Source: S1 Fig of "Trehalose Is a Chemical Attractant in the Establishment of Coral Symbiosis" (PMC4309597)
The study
The authors ask whether the symbiotic algae of corals (Symbiodinium) release sugars that coral larvae can sense. They measure sugars and sugar-digesting enzymes, and test larval behaviour in a small Y-maze with different solutions. The larvae are from the mushroom coral Fungia scutaria, without symbionts (Day 3 in the maze tests).

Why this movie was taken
It is the control run, with filtered seawater in both arms. The maze is a Y cut out of stacked electrical tape (about 600 µm thick) on a glass slide and filled with seawater. About 100 to 500 larvae were added at the base of the Y, then 0.5 µl of filtered seawater at the tip of each arm. The methods say added solutions, including control seawater, contained methylene blue dye to show the solute front; there is no fluorescent marker. In the frames the Y lies on its side, with the two arms pointing left; the small dark dots are presumably the larvae. The run lasted 3 min and the movie shows the last 10 s (300 frames). No scale bar or clock.

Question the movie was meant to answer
How do the larvae move and distribute themselves in the two arms when both receive only seawater?

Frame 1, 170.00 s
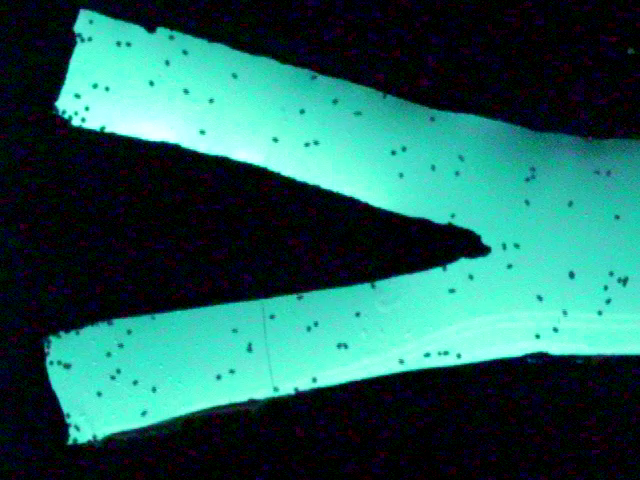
The animals here are planula larvae of the mushroom coral Fungia scutaria, seen as small dark ovals against transmitted light. A planula is little more than a ciliated ectoderm around an endoderm. It has no muscular paddles or fins, so beating cilia drive it through the water, usually with the aboral end leading and the body rotating. In cnidarian planulae generally, sensory cells in the ectoderm, often concentrated aborally, are thought to let chemical cues alter swimming. These larvae carry no symbionts and must acquire algae from seawater, so sensing sugars leaking from Symbiodinium could help them find partners. With only seawater in both arms, this run tests where swimming alone takes them, without an added sugar cue.

Nearly three minutes in, larvae released at the base have already spread past the fork and along both arms, with broadly similar numbers in each. Most are well separated in open water, but small groups sit at the blind ends, especially in the corners. Walls probably collect swimmers that meet them and turn away slowly, which requires no attraction, although flow from loading could also have carried some there. No dye front is evident, and one frame cannot show which larvae are actively swimming.

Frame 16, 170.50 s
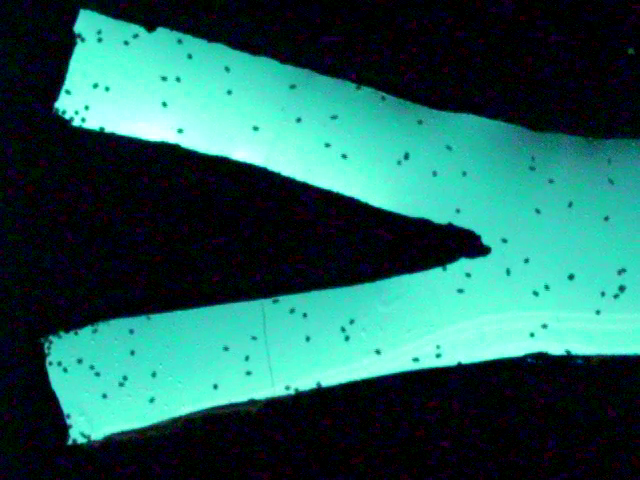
The larvae are now clearly swimming under their own power, and each follows its own course. In the arm lying higher in the view, one larva near the inner wall heads toward the blind end while a neighbour farther from that wall heads back toward the fork. In the other arm, one larva moves toward the tip as another close by moves away. A shared current would carry neighbours the same way, so ciliary propulsion best explains these opposing paths. Active larvae cover several body lengths in half a second, a plausible pace for a ciliated planula.

Not all larvae travel: a pair near one tip stays in place and many in the corner groups barely shift. They may be pressed against tape or glass with cilia still beating, or resting; the beat is not resolved here. This supports walls holding swimmers longer than open water does. Both arms stay similarly occupied, with no collective drift into either, as expected without a cue, though half a second is a short test.

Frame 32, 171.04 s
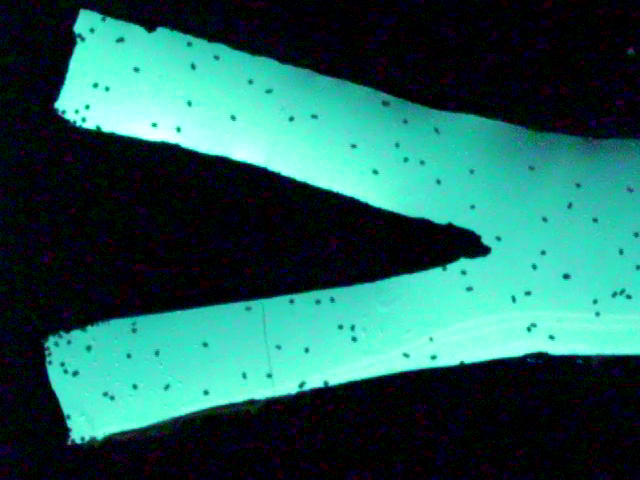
The larvae keep swimming on separate headings, and near-constant direction over half a second suggests smooth ciliary runs rather than frequent reorientation. Midway along the upper arm, one larva moves toward the fork as another moves toward the tip, nearly closing the gap between them. Near the lower arm's tip, three close neighbours split: two travel side by side toward the end wall while the third crosses toward the inner wall. The parallel pair could share a small local flow, but the third larva's path argues against a current sweeping that whole region.

Speed also differs between neighbours. One larva near the lower tip advances several body lengths along the arm, while another close by hardly moves, as do the upper tip's stationary pair and most corner larvae. So stillness is not confined to wall contact; resting, slow turning or contact with the glass or water surface could explain it. Neither arm visibly gains at the other's expense.

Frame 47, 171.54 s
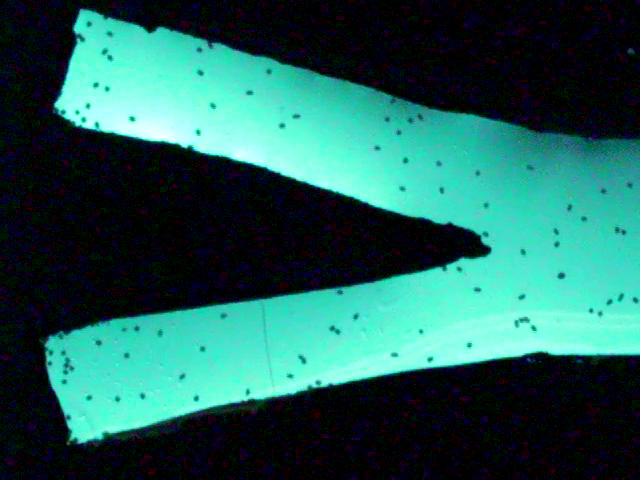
The larvae are spreading by independent swimming, and at the blind end of the lower arm wall encounters now show how loose clusters form and loosen. Two larvae from its inner corner leave the wall and converge side by side, slowing as they join four others in a ragged file near the end wall. Those four barely shift. One neighbour swims away from the tip, while another crosses steadily to the inner wall, so the group probably reflects slow turning or crowding rather than attraction, although contact or hydrodynamic coupling between ciliated bodies could contribute.

In the upper arm, one larva runs into the inner wall midway and stays beside it, and another reaches the outer wall as its neighbour swims off the other way. A close pair farther along that wall separates, so proximity does not bind larvae together. The tip's stationary pair has now held still for 1.5 s, which favours resting or surface contact over a brief turn. Neither arm clearly gains larvae.

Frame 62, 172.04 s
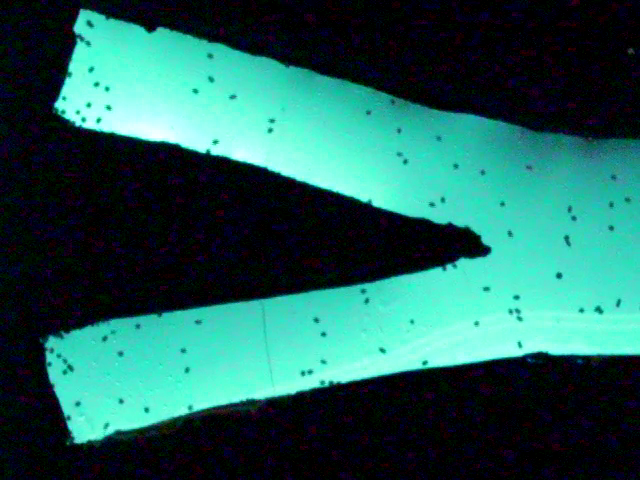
The larvae keep swimming independently, and contact with a wall or another larva is often brief. In the upper arm, a larva at the inner wall travels along it away from the tip as another comes in from open water. They overlap for about a tenth of a second, then separate, one beside the wall and one just off it. The wall therefore does not always stop a swimmer: some larvae probably slide along it while their cilia keep beating. Such sliding could carry larvae to the corners without any attraction.

The loose group at the mouth of the lower arm also spreads out, while one larva deeper in that arm crosses steadily to the inner wall. Midway along the upper arm, two larvae move tipward and the trailing one gains, so they differ in speed even if they share some flow. The file near the lower end wall stays bunched, and the upper tip's still pair has not moved for 2 s. Neither arm clearly gains larvae.

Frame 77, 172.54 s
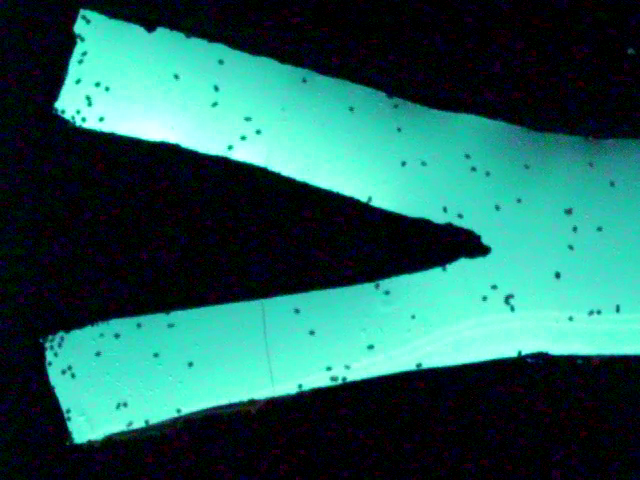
Swimming larvae keep gathering briefly and parting, with no sign of one cue steering them all. At the mouth of the lower arm, the group that had spread out tightens again: about three larvae converge into a touching arc, while one nearby reaches the outer wall. Crossing paths probably produce this encounter, although ciliary currents could help hold bodies together. At that arm's tip, the long-bunched file begins to break up as some members shift toward the inner corner, so its stillness was not permanent attachment.

Three larvae farther along this arm swim tipward. A shared current is unlikely to explain it, because one close neighbour barely moves and another heads the opposite way. In the upper arm, the larva sliding along the inner wall peels off into open water, still heading toward the fork. Wall contact can therefore guide swimmers without trapping them. The quiet pair near the tip is not uniform: one body is fixed, while the other has crept toward it by about half a body length in 2.5 s, so that one is slow rather than attached. Neither arm clearly gains larvae.

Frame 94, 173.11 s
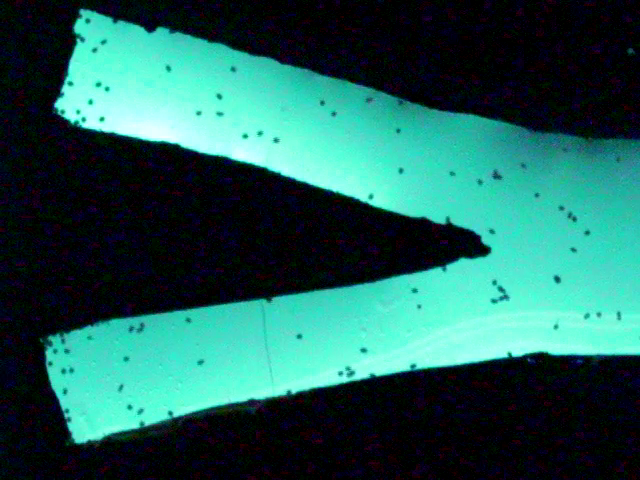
The larvae's separate headings now bring several together while carrying others apart, so local density rises and falls without a shared destination. Near the inner wall of the lower arm, one larva swims tipward and another forkward, and they converge on a third that barely moves. Chance crossing of paths accounts for this, though attraction at close range cannot be excluded. Nearby, one larva leaves the wall toward the fork while two in open water pass in opposite directions, again arguing against bulk flow.

At that arm's end wall, one member of the lingering file swims off along the wall while two stay, extending its breakup. Wall contact probably delays these swimmers rather than fixing them.

Larvae also meet and overlap at the mouth of the upper arm, and the group at the lower mouth rearranges but stays close. Near the upper tip, one body has not moved in 3 s, which fits attachment or a dead or inactive larva; its neighbour continues a very slow creep. Neither arm clearly gains larvae.

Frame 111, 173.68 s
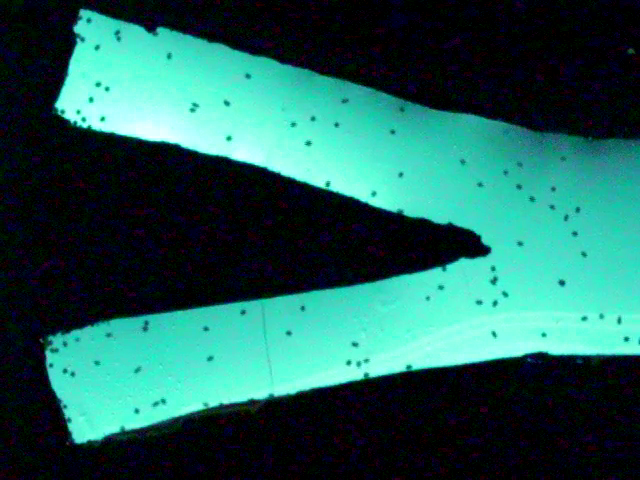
The larvae's encounters are resolving in different ways, which favours chance meetings over a lasting mutual attraction. Near the inner wall of the lower arm, the three that were converging touch for about a tenth of a second. The tipward swimmer then leaves along its original heading, while the other two stay in contact and shift around each other. A persistent attractant from the group should probably have slowed or turned that swimmer, but contact or ciliary currents may be holding the pair.

Groups at both arm mouths also loosen: larvae overlapping at the upper mouth separate within about 0.2 s, and the lower group stretches out. Midway along the upper arm, three neighbours near the inner wall part, one swimming tipward and two forkward, which is hard to explain by a shared current. Elsewhere in that arm, two larvae meet and remain close. Near its tip, the fixed body is still in place and its slow neighbour pauses about half a body length from where it began. Neither arm clearly gains larvae.

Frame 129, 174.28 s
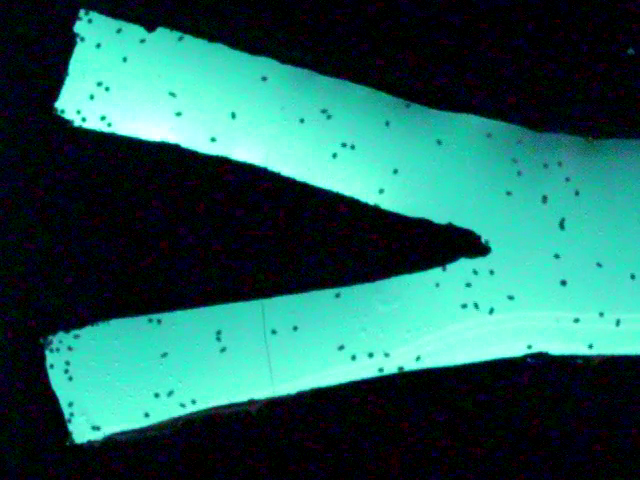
The larvae's close contacts keep ending on their own, which weakens any idea that bodies or their ciliary currents hold pairs together for long. In the lower arm, the touching pair at the inner wall turns around itself and opens a small gap. Two larvae near the outer wall overlap for a few tenths of a second, then separate. The pair that had met in the upper arm also parts, both members heading tipward on diverging paths.

New encounters replace these, consistent with straight swimmers crossing by chance. Midway along the lower arm, a tipward larva meets two heading forkward. At its outer corner, one larva leaves the end wall and meets another arriving along the outer wall. Another swims tipward and joins two slow larvae, so wall clusters gain members as well as lose them.

Near the upper tip, one body has stayed fixed for over 4 s while its neighbour again creeps closer, so only the first could be attached. Neither arm clearly gains larvae.

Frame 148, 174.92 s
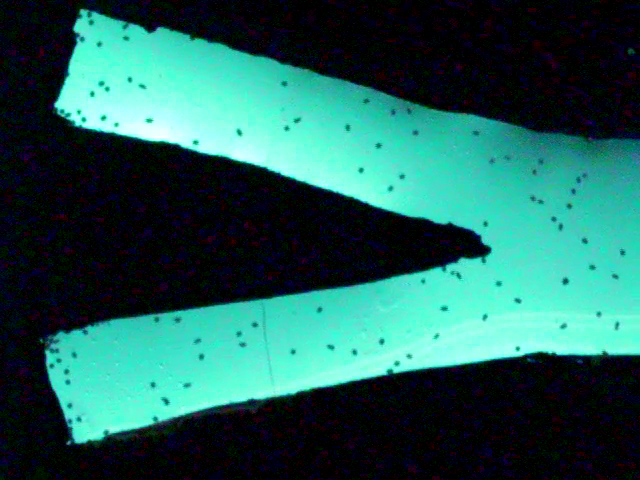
The larvae mostly pass one another without changing course, so these meetings look like crossing paths rather than social attraction. Midway along the lower arm, the tipward swimmer slips past the two it had met within about 0.2 s. It carries on toward the tip while they continue side by side toward the fork. In the upper arm, a close pair splits in opposite directions along the arm, and three neighbours nearer the inner wall spread apart. Holding a heading through a near-collision suggests steady ciliary beating, with little avoidance or capture.

New contacts replace the old ones. Near the lower arm's outer wall, two tipward larvae close up and overlap as a third passes forkward and two others move only slowly, one of them toward the inner side, again unlike a shared current.

Near the upper tip, the fixed body remains, but its slow neighbour has now crept a full body length since the start. Larvae in the same water therefore range from motionless to fast. Neither arm clearly gains larvae.

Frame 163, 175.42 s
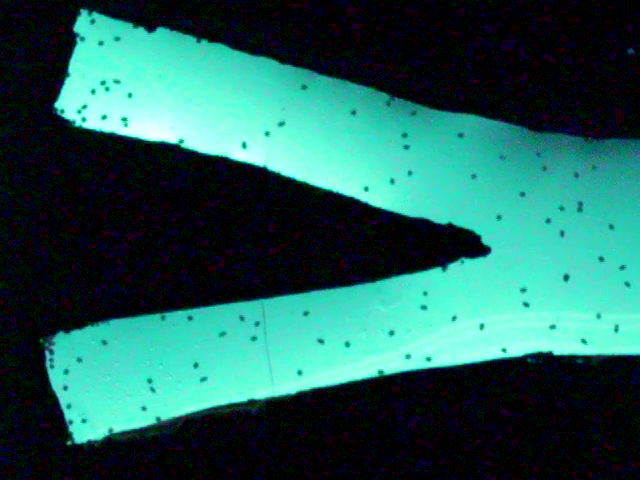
The larvae keep crossing on straight courses, so contact still looks like collision rather than capture. Midway along the lower arm, a forkward swimmer and a tipward swimmer overlap for about a tenth of a second and separate along their original directions. A similar meeting near the upper tip probably ends with one larva passing across another and continuing toward the fixed body there, whose slow neighbour has crept well over a body length from its starting place.

At the lower arm's inner corner, several larvae draw into a short file along the end wall. Meanwhile, one larva leaves the adjacent inner wall for open water and another edges away from the corner. The corner thus exchanges members even while crowded, as expected if larvae keep pushing along the wall with beating cilia until they turn out; attraction is not needed, though not excluded.

In the upper arm, two larvae head tipward while another nearer the outer wall heads forkward. Neither arm clearly gains larvae.

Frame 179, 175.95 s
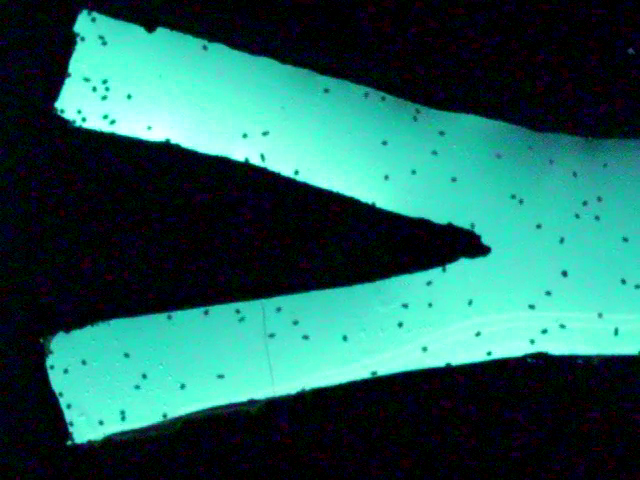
The larvae show that wall contact is a passing state in their swimming. Midway along the upper arm, one larva leaves open water, runs into the inner wall within about 0.3 s and then holds there end-on, while a neighbour already at the wall backs or turns off it. Two more larvae close by continue tipward at similar speed. They could share some flow, but the neighbour's sideways path to the wall suggests self-propulsion. A larva probably stops when its leading end pushes against tape, and ciliary beating with body rotation may later turn it away.

Along the lower arm's inner wall, two larvae travel slowly forkward, and a faster larva from open water closes on another near the wall. Farther out, two neighbours separate, one heading forkward and the other toward the outer wall. The file at the inner corner shifts bodily into the end wall until most of its members merge with the dark tape edge. They have probably pushed against or under the tape rather than swum away, so a corner can look emptier while still holding larvae. Neither arm clearly gains larvae.

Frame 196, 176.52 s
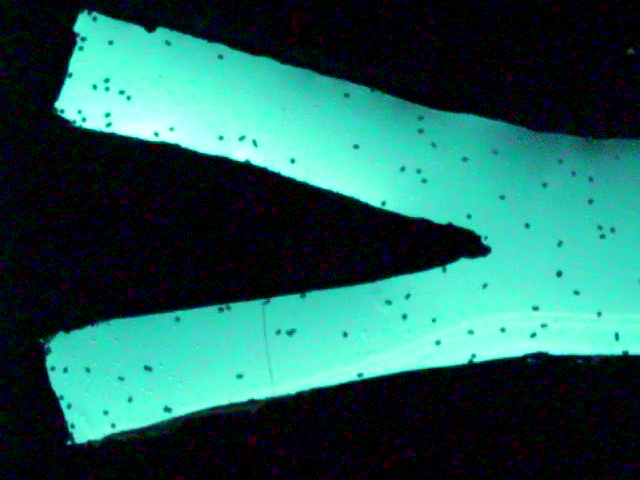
The larvae mostly swim into one another's paths this time, and head-on encounters slow them more than the earlier brisk passes suggested. Along the lower arm's inner wall, a slow forkward larva and a tipward one close steadily until they touch, while a third curves to the wall and continues toward the fork. Near that arm's tip, a fast forkward larva runs into a slower one drifting toward the inner wall. They have overlapped for about 0.2 s without clearly separating. Three more converge in mid-arm, and another joins a larva at the outer wall. Different approach directions favour chance crossings, though steric contact or ciliary currents could prolong them. The distal quarter of this arm now shows about 16 larvae, against about 23 at the start, though some may be hidden at the tape.

In the upper arm, the larva that hit the inner wall still holds there, while two nearby leave the wall for open water, so wall residence varies between individuals. Two others keep heading tipward as larvae nearer the outer wall head forkward. Near the tip, the slow larva is now passing the fixed body about two body lengths from its start. Neither arm as a whole clearly gains larvae.

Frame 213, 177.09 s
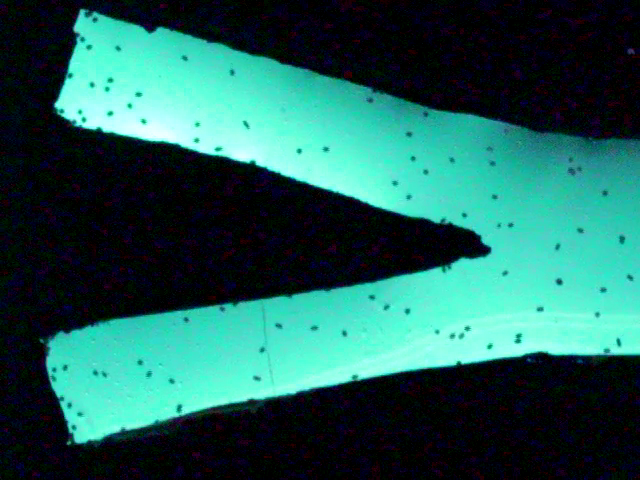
The larvae's slow encounters are now resolving, which argues against the head-on meetings being captures. Near the lower arm's tip, the overlapping pair comes apart within about 0.1 s. One larva keeps heading forward and toward the outer wall, while its slower partner drifts toward the inner wall. The mid-arm trio also spreads: one crosses toward the outer wall, one swims forkward, and one lags nearby. At the inner wall, the touching pair overlaps for about 0.2 s before a small gap reopens; whether they passed or rebounded is unclear. Steric contact probably slowed these swimmers briefly, with their cilia still driving them.

New meetings form meanwhile: two larvae near that tip approach head-on, and several gather at the arm's mouth. In the upper arm, one larva reaches the inner wall as a neighbour leaves it, so wall residence keeps turning over. Near the tip, the slow larva has moved past the fixed body and gains speed to about one body length per second, so its long quiet spell was not attachment. Neither arm clearly gains larvae.

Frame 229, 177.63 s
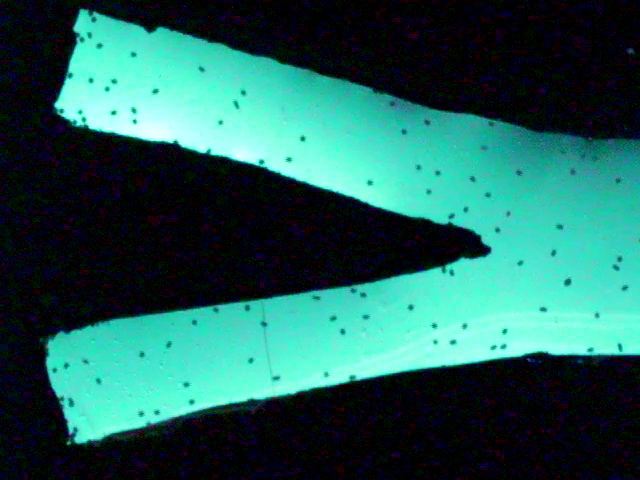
The larvae's head-on meetings now look more like slips and deflections than stops or captures. Near the lower arm's tip, the two approaching larvae meet within about 0.1 s and slide past each other. One continues tipward, while its partner makes little headway and is displaced toward the outer wall, probably by contact or near-body flow. A neighbouring pair also separates: one member curves toward the inner wall and fork while the other barely shifts, so their ciliary thrust or surface contact probably differs. At the inner wall, two close larvae draw apart slowly in opposite directions.

Along the upper arm's inner wall, one larva keeps sliding tipward, the next slows against the wall, and a third edges forkward. Tape therefore guides swimmers in both directions, which could feed the corners without attraction. The loose group at the lower mouth tightens briefly, then spreads. Near the upper tip, the slow larva keeps swimming away from where it lingered while the fixed body beside it stays put, and neither arm clearly gains larvae.

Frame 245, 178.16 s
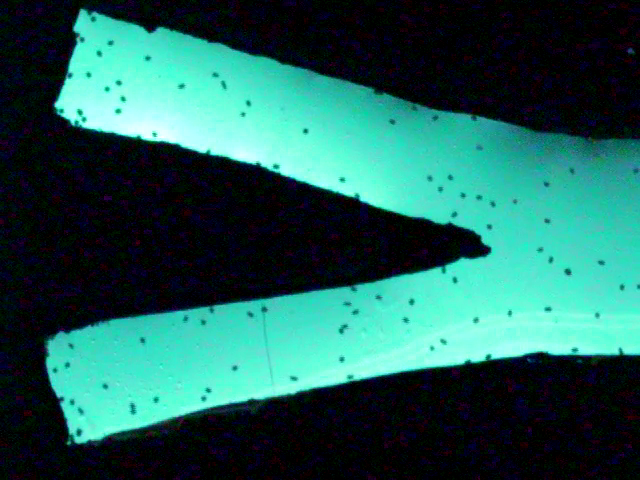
The larvae again mostly pass one another on separate headings, and opposing traffic at the lower arm's inner wall shows this clearly. One larva slides along the wall forkward while another swims tipward and obliquely toward the wall. They come almost into contact for about 0.1 s, then each continues its way, so neither wall contact nor a neighbour's ciliary flow captures them. Nearer the fork, a forkward and a tipward larva also pass closely, but the latter then touches a slower larva, so slow animals may act as temporary collecting points. Near the outer wall by the tip, larvae bunch and overlap before one moves off forkward.

At the lower mouth the loose groups spread, with two members reaching the outer wall. Midway along the upper arm, a close pair divides and each nears a new neighbour, while another larva slides tipward along the inner wall. Near the upper tip, the once-slow larva has left the fixed body about two body lengths behind, so the two were neighbours by chance. Neither arm clearly gains larvae.

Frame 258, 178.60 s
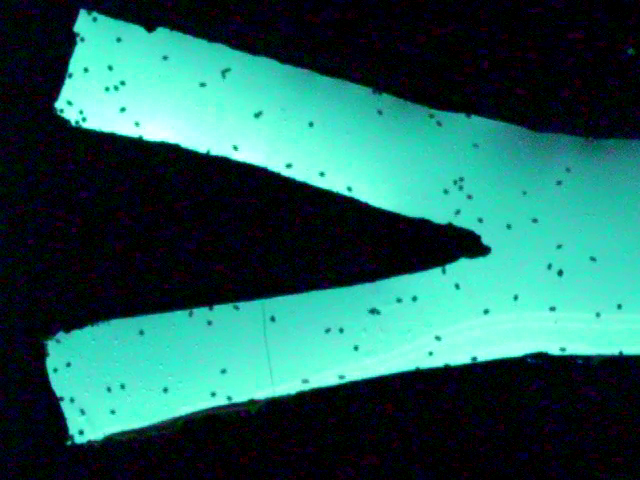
The larvae keep forming and dissolving contacts. Near the lower arm's tip, an overlapping pair parts within about 0.1 s: one larva crosses steadily toward the inner wall and nears a slow neighbour, the other edges tipward. Another pair there also separates, although both swim forkward, so unequal speed or heading is enough to end contact. Farther along, one pair opens while several larvae meet and overlap, and larvae at the upper mouth draw closer together. Paths crossing by chance explain this, though close-range interactions remain possible.

In the upper arm, larvae in the outer half move mostly forkward, bringing two pairs into contact, while most moving along the inner wall head tipward. Opposing paths exclude one uniform current, but this pattern would also fit a slow circulation added to ciliary swimming; with so few animals, chance alignment of individual headings is as likely. One larva near the inner wall heads forkward, so self-propulsion still matters. Corner larvae barely shift, and neither arm clearly gains larvae.

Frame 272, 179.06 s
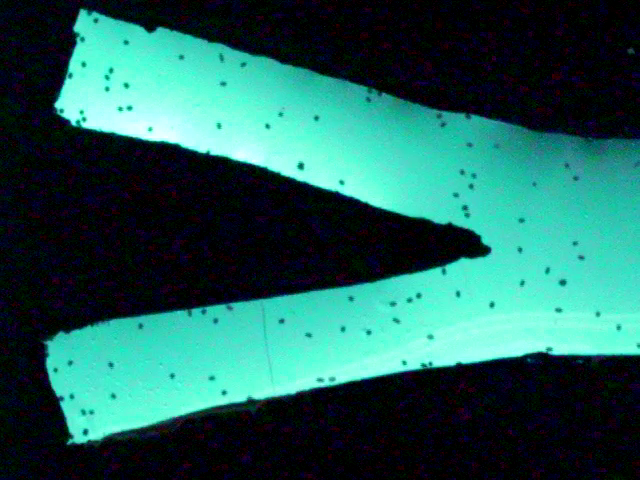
The larvae are still breaking contacts as readily as they make them, and neighbours' opposing courses again point to self-propulsion. Near the lower arm's tip, one of a close pair crosses steadily toward the inner wall while its partner edges slowly toward the outer wall. Farther along, a tipward swimmer and a forkward swimmer move past each other a few body lengths apart. Nearer the end wall, another larva swims steadily tipward until it almost touches a nearly motionless one, so slow individuals continue to collect passers-by.

In the upper arm, both pairs that had come into contact separate over about 0.4 s, their members diverging. Meanwhile, two larvae near the inner wall close from opposite directions and overlap, and another leaves that wall for open water. The outer half still drifts mainly forkward, so slow circulation remains possible, but the forkward swimmer near the inner wall shows it cannot set every course. Corner larvae barely shift, and neither arm clearly gains larvae.

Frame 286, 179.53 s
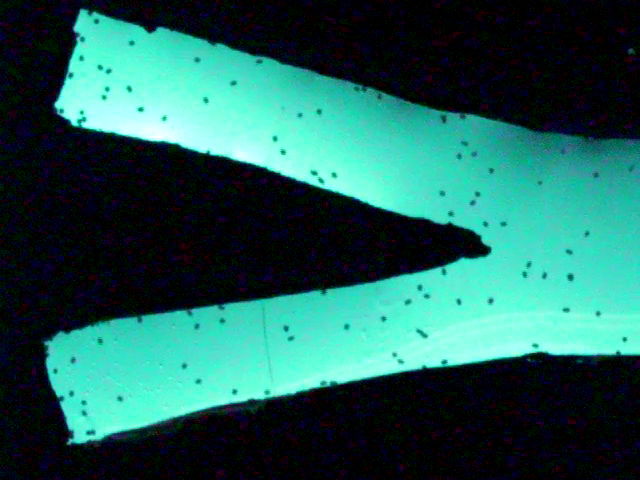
The larvae keep leaving and reaching walls on their own headings, so wall contact remains a pause or guide rather than a destination. Along the lower arm's inner wall, one larva steers steadily into open water while a close neighbour holds at the tape. Nearer the tip, another crosses from mid-arm almost to the same wall, and one already close to it reaches it. These opposing paths over a short stretch of wall are best explained by each animal's own ciliary thrust.

In the upper arm, the overlapping pair at the inner wall comes apart, and a loose trio remains there, though identities are uncertain. Larvae in the outer half still move forkward, one reaching the outer wall, so slow circulation remains possible. At that arm's mouth, the crowded file loosens, while three larvae draw together in the junction. Such reshuffling needs only crossing paths. The upper inner-corner larvae barely shift, and neither arm clearly gains larvae.

